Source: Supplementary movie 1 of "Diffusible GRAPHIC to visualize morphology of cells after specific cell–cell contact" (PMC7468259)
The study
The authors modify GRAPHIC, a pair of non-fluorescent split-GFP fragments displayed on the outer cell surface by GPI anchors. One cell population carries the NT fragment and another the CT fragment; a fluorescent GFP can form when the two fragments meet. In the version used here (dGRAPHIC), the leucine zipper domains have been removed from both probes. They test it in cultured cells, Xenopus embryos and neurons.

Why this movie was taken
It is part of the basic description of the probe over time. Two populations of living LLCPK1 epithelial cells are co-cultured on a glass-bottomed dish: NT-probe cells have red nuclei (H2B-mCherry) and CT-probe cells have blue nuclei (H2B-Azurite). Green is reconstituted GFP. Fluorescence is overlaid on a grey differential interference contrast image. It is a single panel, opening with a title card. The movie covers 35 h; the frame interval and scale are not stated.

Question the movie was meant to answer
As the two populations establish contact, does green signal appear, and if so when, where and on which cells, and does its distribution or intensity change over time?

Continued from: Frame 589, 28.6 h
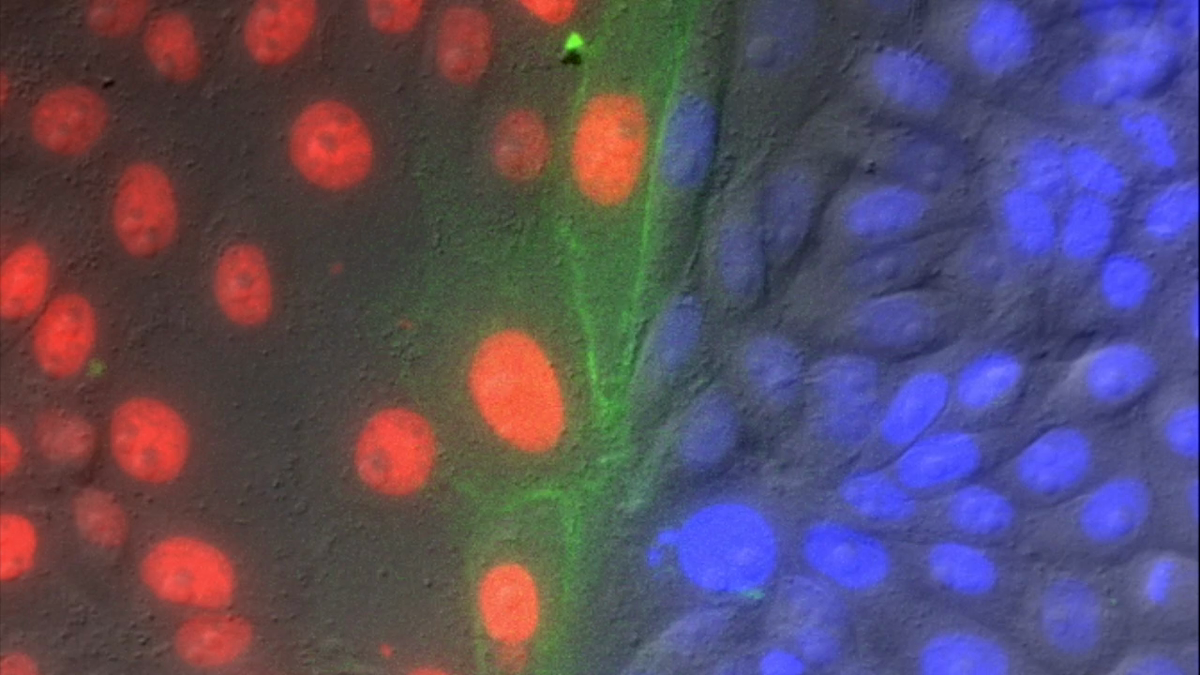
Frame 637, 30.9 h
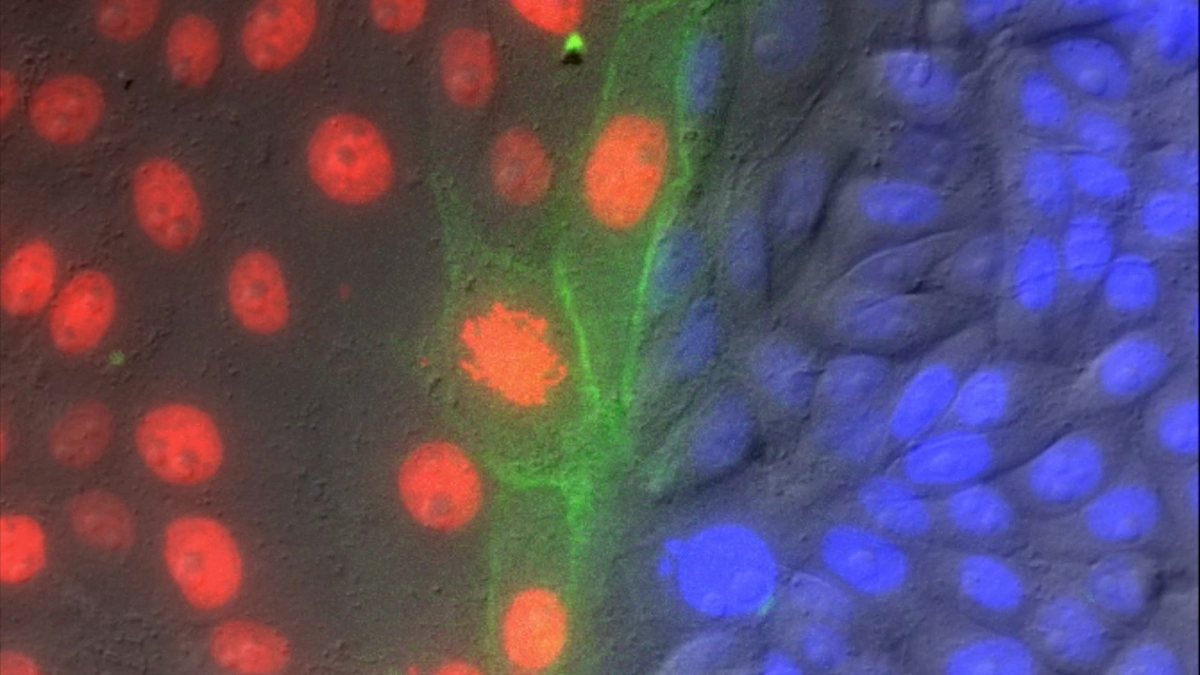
The GFP on NT cells holds nearly steady until about 30.3 h, then brightens as two divisions beside the interface show how it behaves on moving membranes. The large front NT cell enters mitosis between 30.5 and 30.9 h: its smooth nucleus gives way to a ragged mass of condensed chromosomes, as in prometaphase. At the same time, GFP haze ends more sharply at what appears to be its rear edge, with a traceable line beyond its upper side. Signal has therefore probably crossed the whole cell, as lateral diffusion predicts. Mitotic rounding would steepen the sides and stack more membrane in view, so the crisper outline and the step in brightness need not mean new GFP.

A CT cell touching the foremost NT cell forms a metaphase plate by 29.8 h and has two daughters by 30.5 h, separating along the boundary. The GFP line bends around the rounded cell, then briefly bulges between the daughters, probably because NT membrane follows the changing shape, though signal in the CT furrow is possible. Neither daughter shows a full outline, so the NT bias persists. The pale strip beside another CT nucleus also remains, and by 30.9 h stands out as a small patch apart from the NT border.

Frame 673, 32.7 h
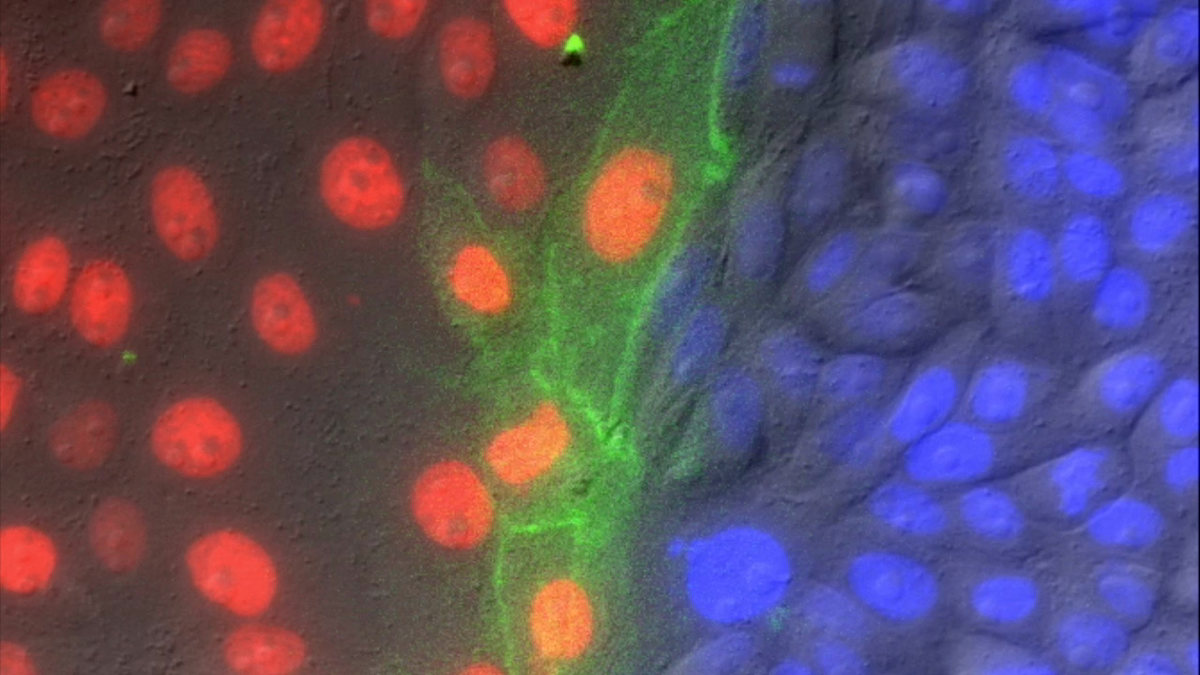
The dividing front NT cell passes its reconstituted GFP to both daughters. Its chromosomes align by 31.5 h, have separated by 32.1 h, and form two compact nuclei by 32.7 h. At 32.1 h, GFP lines the cleft between the daughters, where the furrow draws in surface membrane. By 32.7 h haze traces the tapered rear daughter, which appears set back from the CT front. Inherited membrane explains this without fresh NT-CT contact there, so division adds to diffusion in carrying signal away from the interface. The bright border with the foremost NT cell weakens and breaks up as the daughters flatten, supporting an edge-on contribution to its brightness.

The foremost NT cell brightens, and its upper margin pushes further toward the CT side. A CT cell behind the front also divides, with no visible GFP. The faint patch beside a CT nucleus near the interface persists and keeps its place next to that nucleus as it shifts. This favours GFP on the CT cell's own membrane, by transfer or persistent NT-CT complexes, though an NT lamella beneath it is not excluded, so the NT bias may not be absolute.

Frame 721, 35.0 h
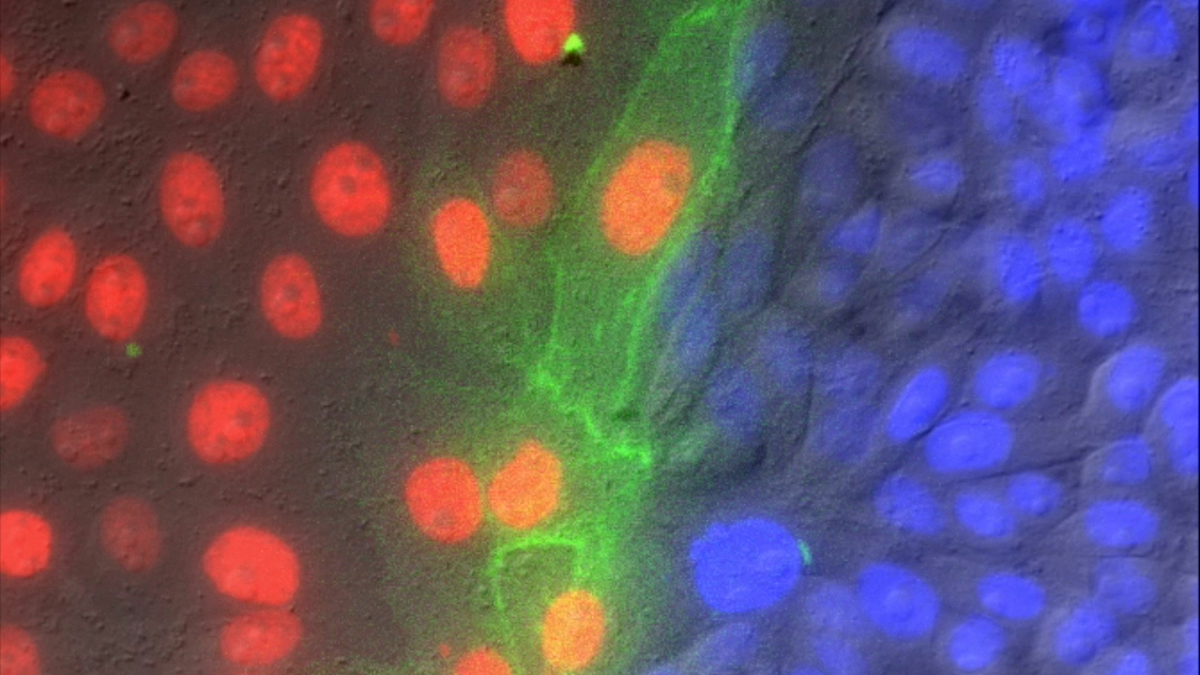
NT cells end the movie with reconstituted GFP spread over several front cells and still reaching rearward. Both daughters of the front NT cell keep their inherited signal: their nuclei enlarge and the rear daughter spreads, so its tapered GFP outline softens into broad haze by 35.0 h. Haze also strengthens around the NT nucleus beside the other daughter. The foremost cell's upper CT-facing line softens while its surface stays bright, whereas the lowest NT cell's border becomes a more continuous arch. This fits complexes spreading through NT membrane as cells flatten, although focus could contribute to the haze.

A CT cell well behind the front separates its chromosomes by 33.4 h and forms two daughter nuclei without visible GFP. The perinuclear glimmer stays compact, and the faint CT patch persists unresolved. Overall, GFP appeared hours after contact and then accumulated mainly on NT cells. The reason for that bias, and whether the CT anchor pulls free, remain untested here.

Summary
Two LLCPK1 sheets display complementary split-GFP halves on GPI anchors, so GFP should form only where NT and CT membranes meet. The label clock counts the title card, so imaging starts at 11.7 h; if the stated 35 h are imaging time, real intervals are about one and a half times those on the labels. At 11.7 h a bare strip separates the sheets, and like-cell contacts are dark. Both sheets migrate while dividing, nearly close the gap by 14.6 h, and abut along much of it by 16.9 h. A weak trace of GFP becomes discernible at the boundary around 20 h. By 22.8 h GFP is convincing and already extends over a front NT cell. It then brightens and reaches further NT cells, with signal along NT-NT borders and haze fading rearward (28.6 h), pauses until about 30.3 h, and rises again. A front NT cell divides between about 30.5 and 32.7 h, and both daughters keep GFP. By 35.0 h several NT cells are lit, while neighbouring CT cells lack comparable outlines apart from a faint patch beside one CT nucleus. Continued assembly at the interface, with lateral diffusion in the NT membrane after the CT anchor pulls free, probably explains this, but neither diffusion nor anchor release is measured.

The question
Yes: GFP appears after the populations meet. The 16.9 h frame, about 8 h into imaging, shows apposition without membrane GFP. The first trace follows roughly four to five real hours later, about 12 to 13 h into imaging, and convincing signal at the junction and over a front NT cell seven to nine hours after apposition (21.6 to 22.8 h labels). The 28.6 and 35.0 h frames show it strengthening and spreading, mainly on NT cells at and behind the interface. The movie answers clearly for appearance, intensification and loss of confinement to the contact line. It answers only partly for the exact delay, because DIC cannot date close membrane contact and the image interval is inferred, and for which membrane carries GFP, because overlying CT lamellae and the CT-side patch remain unresolved.

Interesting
First, GFP accumulates mostly on NT cells. The CT half may detach more readily, or NT cells may clear complexes more slowly. The bias is clear here, its cause unknown. It is not absolute: a patch beside a CT nucleus appears by about 26 h, after NT cells light up, and later stays with that nucleus. Swapping anchors, matching probe expression and labelling each half separately would test this.

Second, the contact line moves toward the CT side after contact, most visibly for the foremost NT cell between 22.8 and 35.0 h, and nearby CT nuclei become crowded. NT cells may push or spread more strongly. The shift is fairly certain, but a difference between the lines is a guess. Probe-free controls, swapped nuclear labels and traction measurements would help.

Third, haze reaches NT cells set back from the front, including around a second-row nucleus at 35.0 h. Inherited membrane explains one daughter; elsewhere, hidden lamellae could touch CT cells, or GFP could pass between NT cells. Confidence in transfer is low. Confocal imaging with mosaic membrane labels, plus photobleaching, would distinguish these routes.

